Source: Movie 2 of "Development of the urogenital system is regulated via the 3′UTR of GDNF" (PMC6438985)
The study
The authors use mice in which the 3′UTR of the Gdnf gene is replaced by a sequence less responsive to microRNAs, so cells that normally express Gdnf make more of it. They examine the kidney, ureter and reproductive tract of these mice. GDNF is a secreted ligand that signals through the receptor RET.

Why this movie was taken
It is the mutant half of a pair; Movie 1 shows a wild-type kidney. A kidney from a homozygous Gdnf hyper/hyper mouse embryo was dissected and cultured. According to the matching figure, kidneys were taken at E11.5 and cultured for 24 h. The Hoxb7CreGFP transgene puts GFP in the nephric duct and its derivatives, including the ureteric bud epithelium, which appear bright here. Imaging was by epifluorescence microscopy, shown in greyscale as a single panel. There are 21 frames; no clock or scale bar is visible in the first and last frames, and the frame interval and exact span of the movie are not given in the main text.

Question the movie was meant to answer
How do the tips and trunk of the ureteric bud change in shape and length over time in a kidney with raised GDNF?

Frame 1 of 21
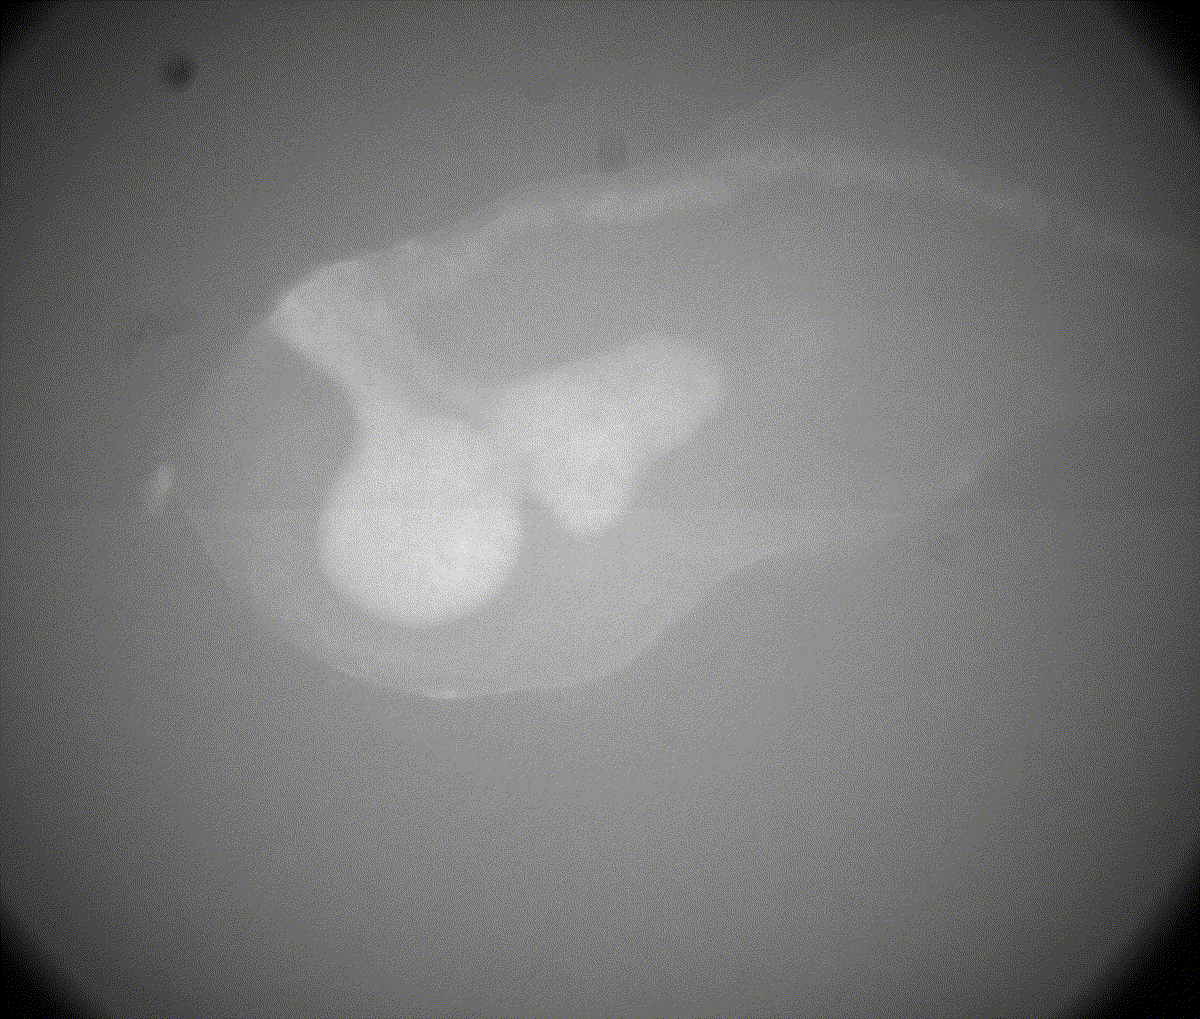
The system is an E11.5 mouse kidney rudiment, in which an epithelial tree grows by exchanging signals with the mesenchyme around it. Hoxb7CreGFP marks the nephric duct, which runs as a thin, faint tube along the edge of the explant, and the ureteric bud that has grown out near one end of it. The unlabelled metanephric mesenchyme shows only as a hazy mass enclosing the bud. In normal kidneys, this mesenchyme secretes GDNF, which activates RET and its co-receptor GFRα1 on bud tip cells. The tip cells proliferate, rearrange and split, while cells left behind form the trunks and the future ureter. Here the mesenchyme should make excess GDNF, so the movie tests how a stronger signal shifts the balance between tip growth and trunk elongation.

The bud has already invaded and branched, but not into the slim, symmetrical T typical of this stage. One tip is a large, rounded bulb, and the other side is a broad mass with two lobes, probably already dividing again. The stalk is short, and a second, fainter strand beside it could be a separate stalk or its other wall. Swollen tips fit an expanded RET-responsive population, though one frame cannot show growth, and out-of-focus fluorescence may exaggerate their width.

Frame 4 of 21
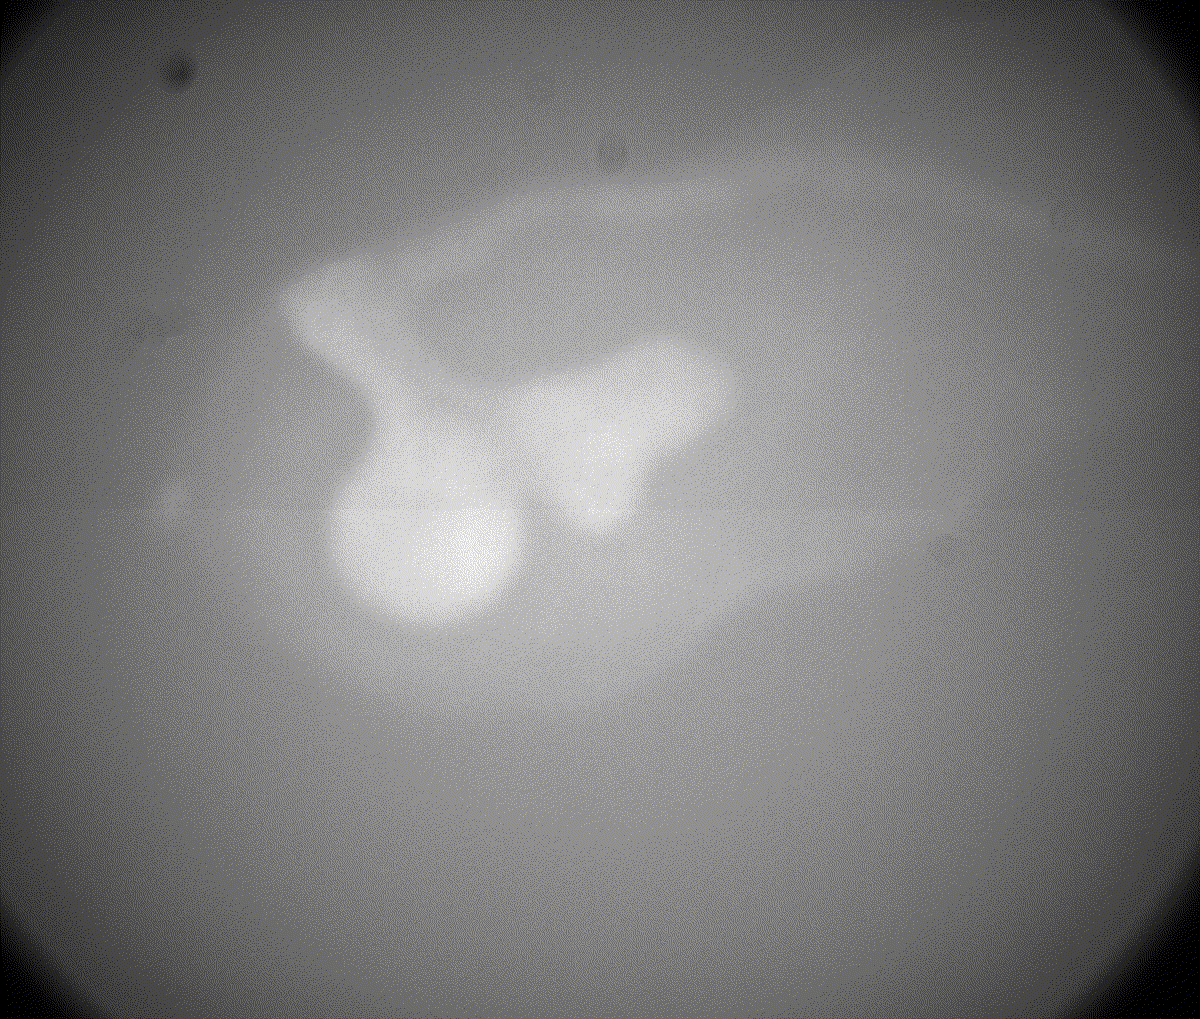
The bud tree has barely changed shape: the rounded tip neither enlarges nor splits, and the two-lobed branch keeps both lobes with no new cleft. The stalk joining them to the nephric duct shows no clear lengthening either. Branching depends on tip cells dividing and rearranging, so any such activity has not yet produced a measurable change in form. The early part of culture may also include a recovery lag after dissection.

The rounded tip carries more Hoxb7CreGFP signal on the side facing the lobed branch, and did so from the first frame; the imbalance grows only slightly. The epithelium may be thicker or stacked in depth there, but a tilted bulb would look the same. The whole tree, stalk and lobes included, brightens in the first step and then holds, which points to focus or illumination rather than a burst of reporter expression. The mesenchyme's margin blurs along with the duct, so the explant has probably settled or drifted in focus, and its apparent spread is not evidence of growth.

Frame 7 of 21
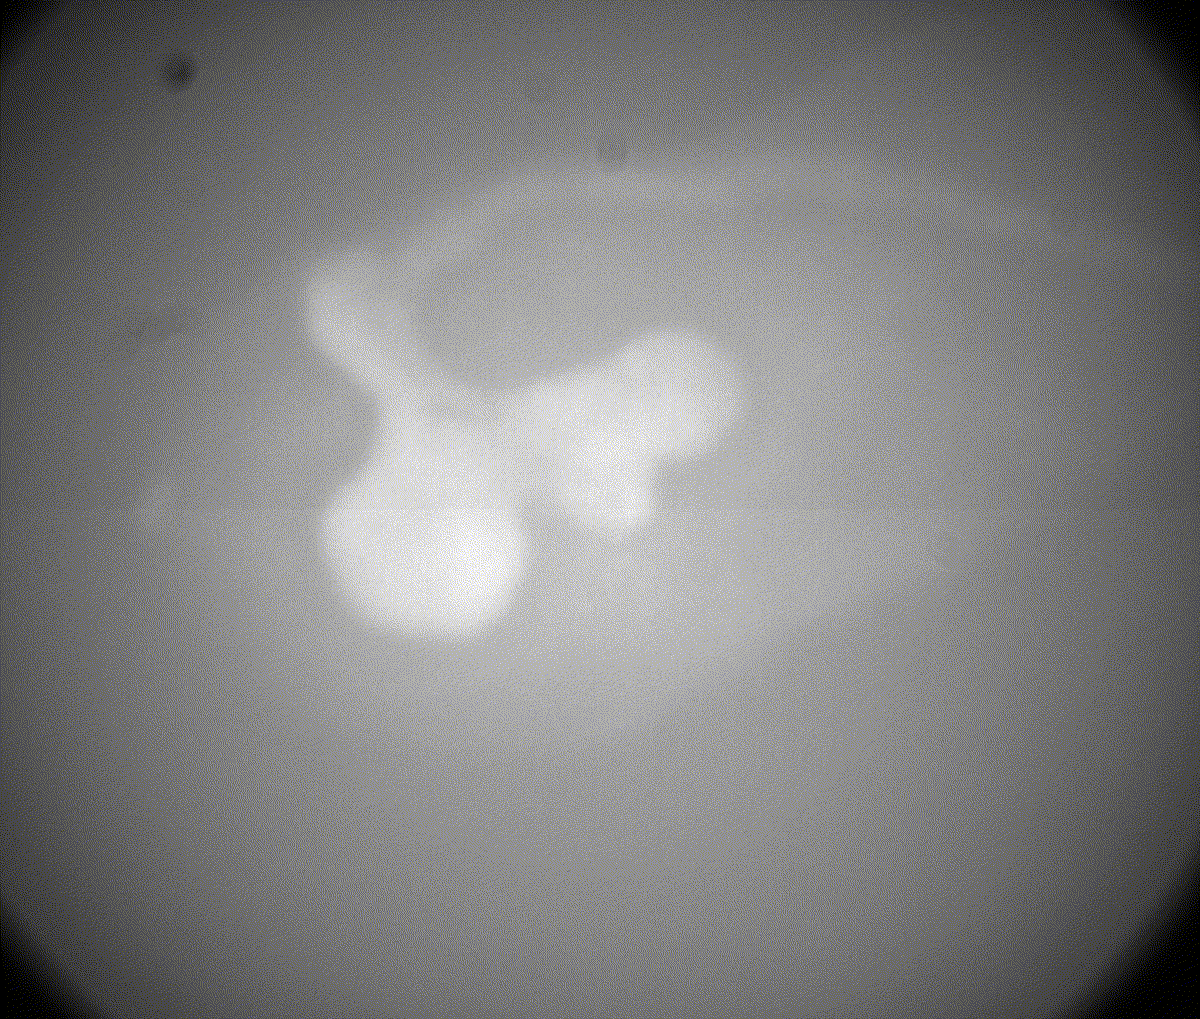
The bud tips are now remodelling while the trunk lags. In the branched side, the far lobe fills out from a blunt finger into a round ampulla, and the lower lobe changes from a taper to a squarer knob. The notch between them sharpens as the lobes swell on either side, so this cleft probably deepens by outgrowth of its flanks rather than by the epithelium pulling inward.

The large bulb widens slightly and its leading face flattens. In normal kidneys, tips often broaden and flatten before splitting, but no cleft has formed here. Its brighter side persists, which makes a brief focus change less likely, although tilt remains possible.

The stalk does not visibly lengthen; its duct end shifts and rounds, probably as the explant settles. Tip enlargement without trunk extension fits excess GDNF keeping more RET-responsive cells in the tips, although cell number and fate are not visible here.

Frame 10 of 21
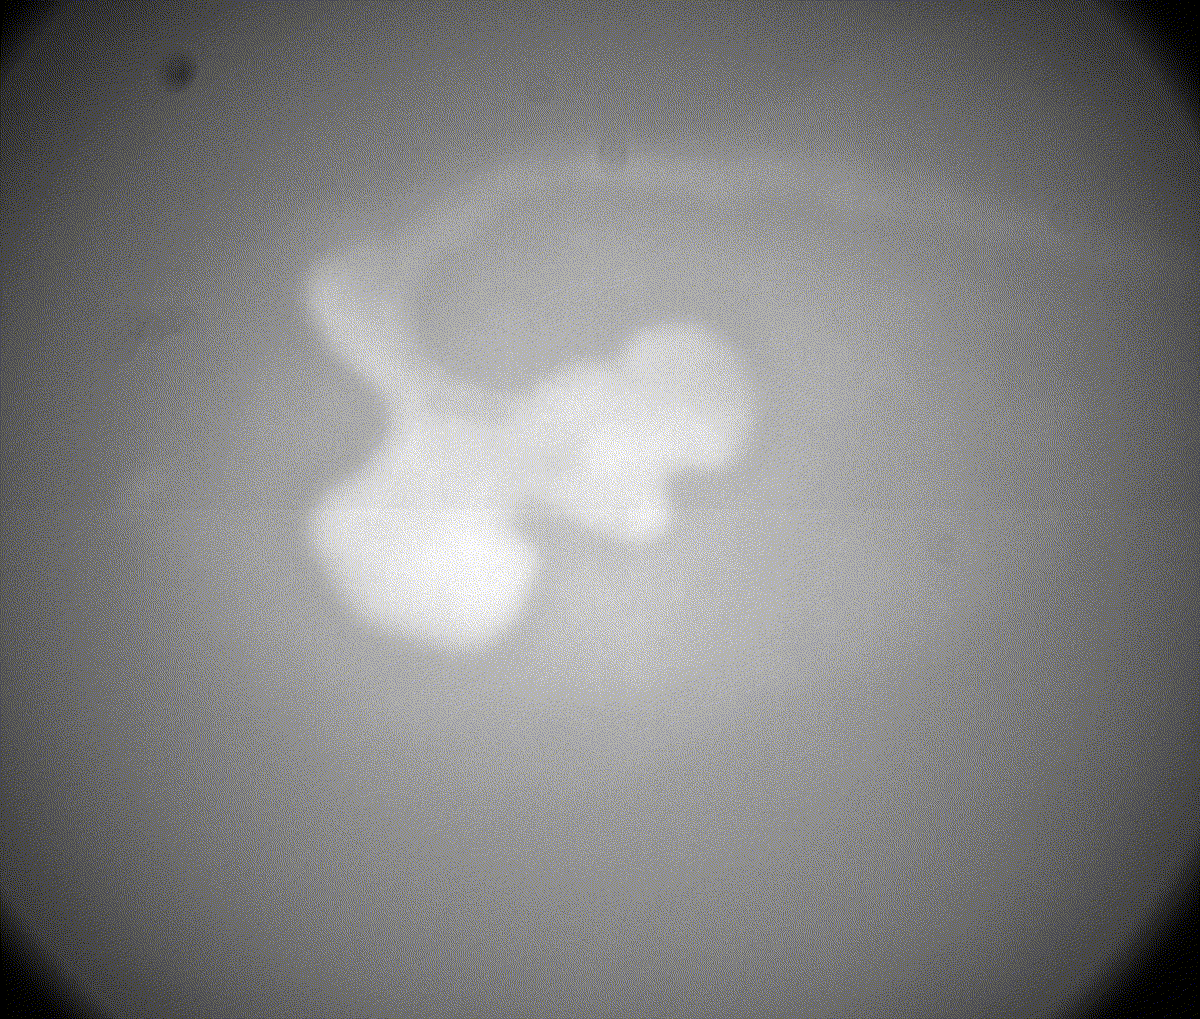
The swollen bulb is turning from a round ampulla into a broad, cornered tip, the shape that in normal kidneys usually precedes a split. Its outer flank pushes into a shoulder, its opposite flank bulges toward the lobed branch, and the face between its outer shoulder and leading end flattens. Both flanks move outward steadily, so simple drift is unlikely. In clonal tracing of other kidneys, RET mainly helps cells move to and stay at the tip, with little direct effect on division (PMC4760680); cell movement toward the corners is thus a likely contributor here, though cells are not resolved. No cleft separates the corners yet. Hoxb7CreGFP signal rises only about 5% on both sides of the bulb, too little to show that the epithelium is deepening.

In the branched side, the far lobe also enlarges and its underside gains a corner, while an indentation appears between its upper side and the parent branch. The lower lobe tapers outward, keeping the intervening notch sharp. The stalk still does not clearly lengthen, but its middle becomes about a fifth narrower as the fainter inner side recedes. Outgrowth remains biased toward tips, as expected if excess GDNF favours the tip state.

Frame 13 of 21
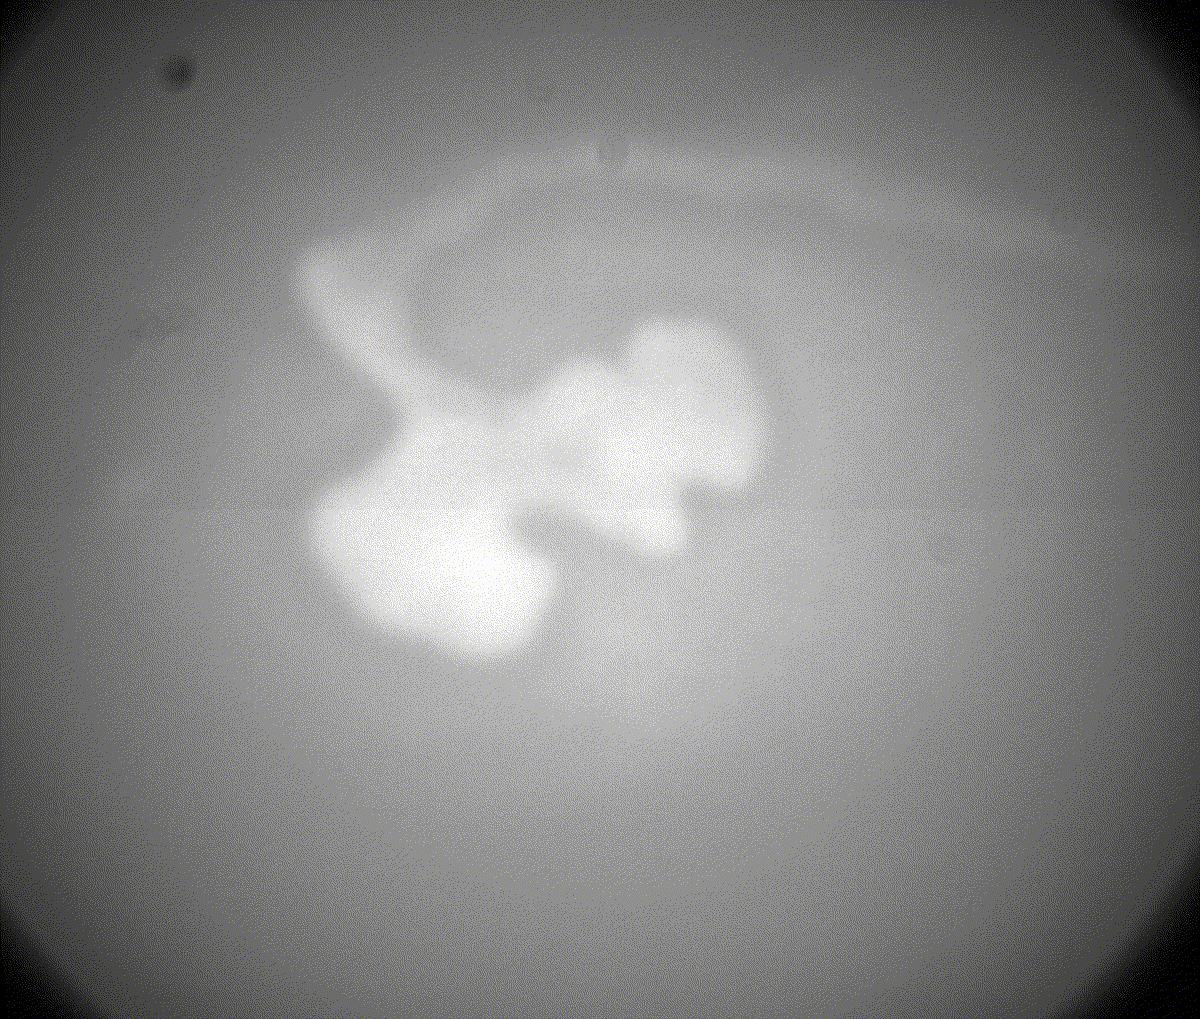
The branched side is resolving into separate tips. The upper flank of its parent branch now bulges as a rounded knob, divided from the far lobe by a sharper indentation, so a third tip is probably forming there. The far lobe widens and its lower corner extends, while the lower lobe lengthens into a point and keeps the notch between them open. A dimmer patch persists at the branch centre, perhaps a lumen or a gap between overlapping lobes.

In the large bulb, growth is uneven: the corner facing the lobed branch and the leading end advance steadily, whereas the outer shoulder hardly moves. The face between shoulder and leading end dips slightly, a possible early cleft. Tip cells probably divide or rearrange most at the advancing corners, but cells are not resolved.

The stalk is now measurably longer, by a little under a fifth since the previous note. Most of that gain comes from its duct end moving away from the bud, so the stalk may be extending and pushing the duct outward, or the explant may be spreading and drawing the stalk out. Tips and trunk are thus changing together, with new form still appearing only at the tips.

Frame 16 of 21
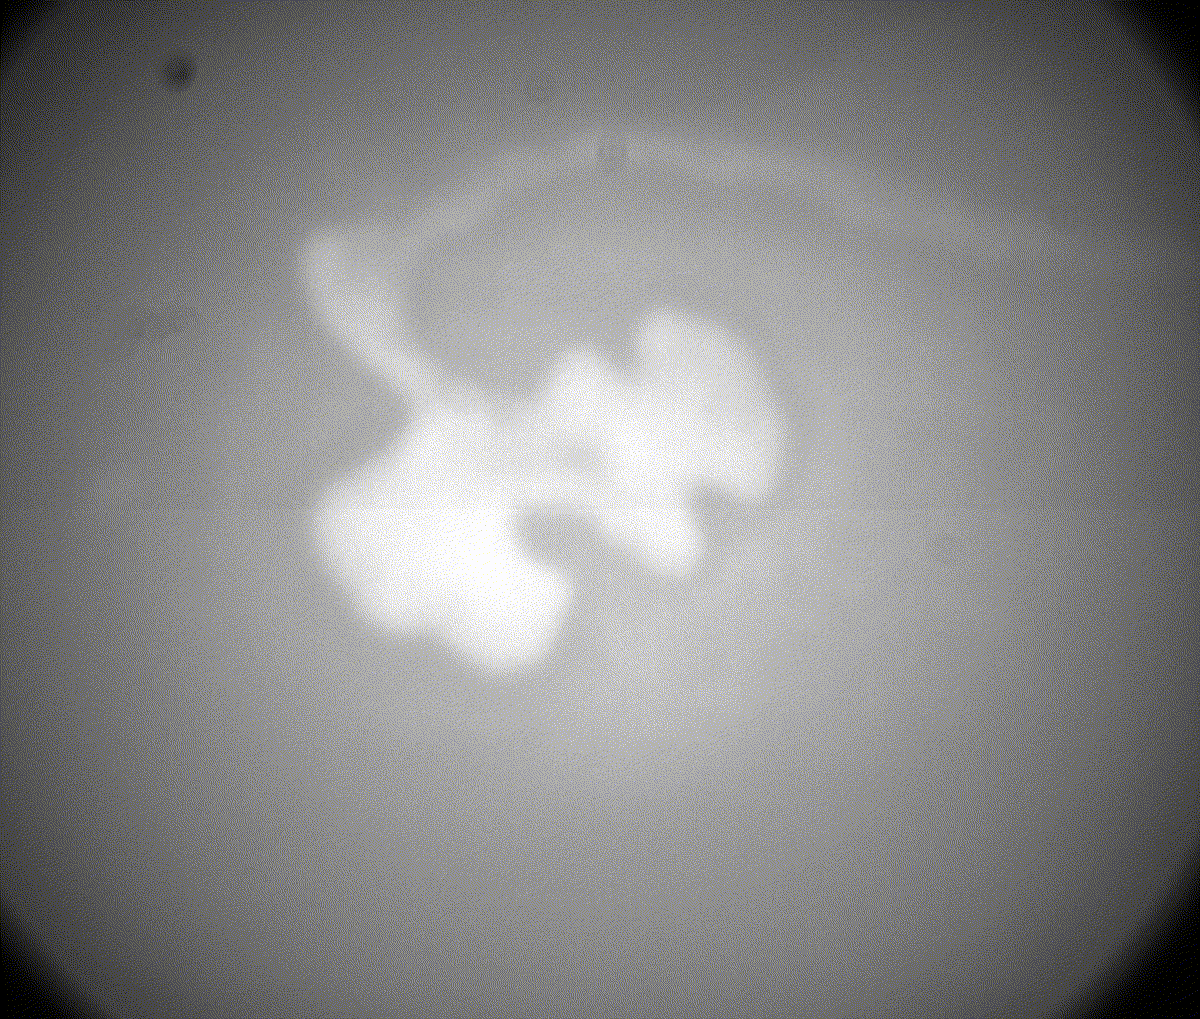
The large bulb is now starting to split. The shallow dip on its leading face deepens steadily into a real cleft, about three times deeper than in the previous note, separating the outer shoulder from the leading end. The leading end advances while the outer shoulder barely moves, and the cleft floor withdraws toward the stalk by roughly half the distance the leading end gains. The cleft therefore probably forms both by outgrowth of its leading flank and by inward movement or rearrangement of cells at its floor. The daughters are unequal and still share a broad base.

In the branched side, the upper knob narrows into a short finger as its indentation from the far lobe deepens, strengthening the case for a third tip. The far lobe fans out, its two corners spreading around a broad outer face, much as the bulb did before its cleft. The lower lobe advances and becomes blunt, so its earlier point was not a lasting taper.

The stalk thins near the bud and lengthens modestly, though the duct also shifts away. Trunk extension therefore occurs, but the new branches stay short and crowded, consistent with excess GDNF favouring tips.

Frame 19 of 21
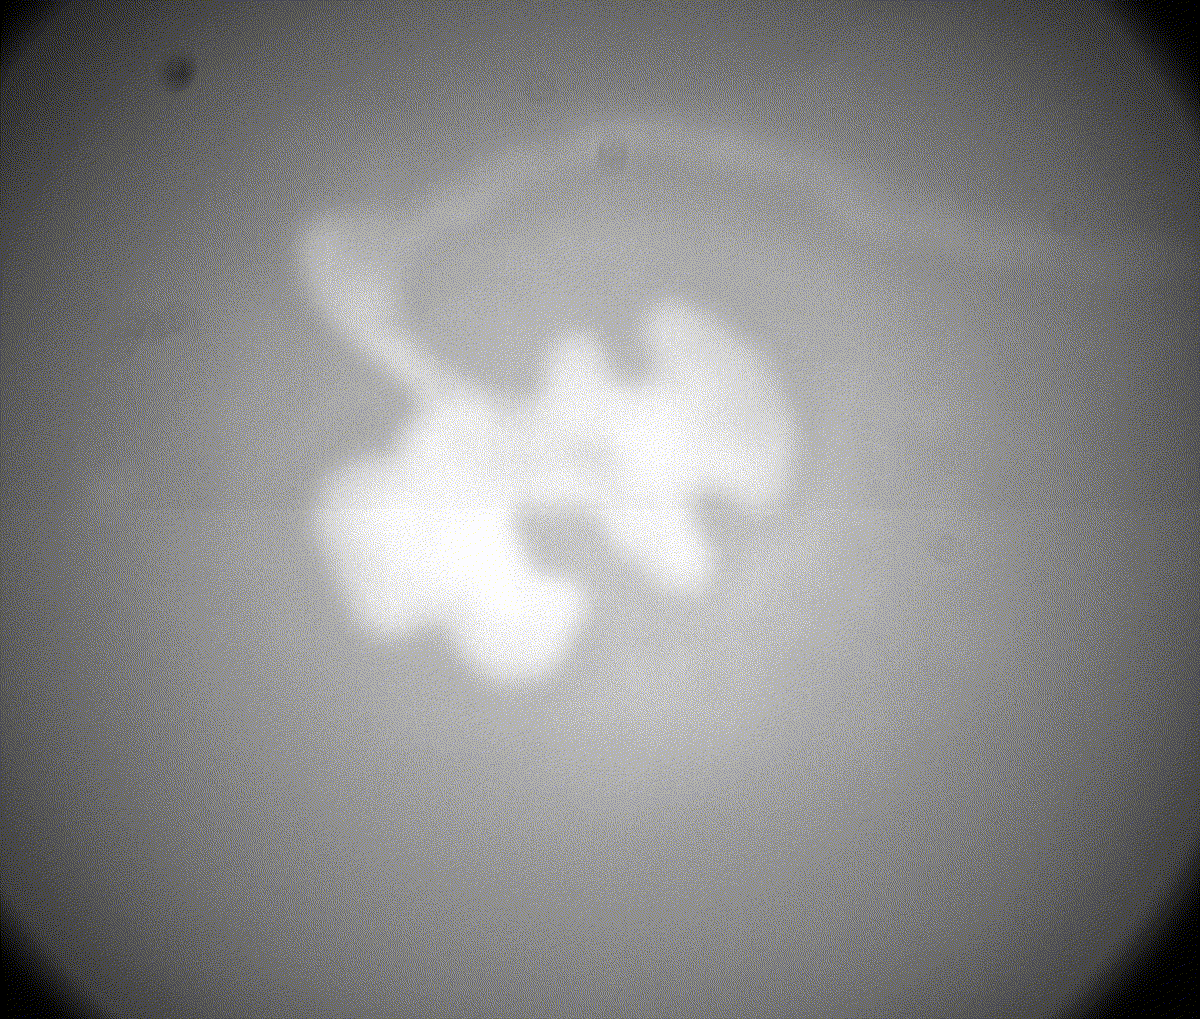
The large bulb is committing to its split: the cleft narrows and its depth nearly doubles, separating a blunt leading daughter from an outer daughter. The leading daughter still advances and broadens toward the lobed branch. The outer one extends a little beside the cleft, and its stalk-side shoulder squares off. The cleft floor keeps receding toward the stalk as both flanks grow out, so local cell rearrangement at the floor probably contributes along with outgrowth.

In the branched side, the upper knob lengthens into a distinct finger, confirming it as a separate branch. The far lobe's two corners spread further, but its outer face remains uncleft, so it lags behind the bulb. The lower lobe lengthens and its end becomes squarer. The fading central patch is uncertain evidence of lumen change because focus softens.

The stalk lengthens only slightly while the duct shifts away. Excess GDNF thus appears compatible with splitting, but the daughters remain broad and joined at the base. In the paired wild-type kidney at this frame, both original tips have also split, and the daughters are narrower, with slender stalks behind the pair nearer the main stalk.

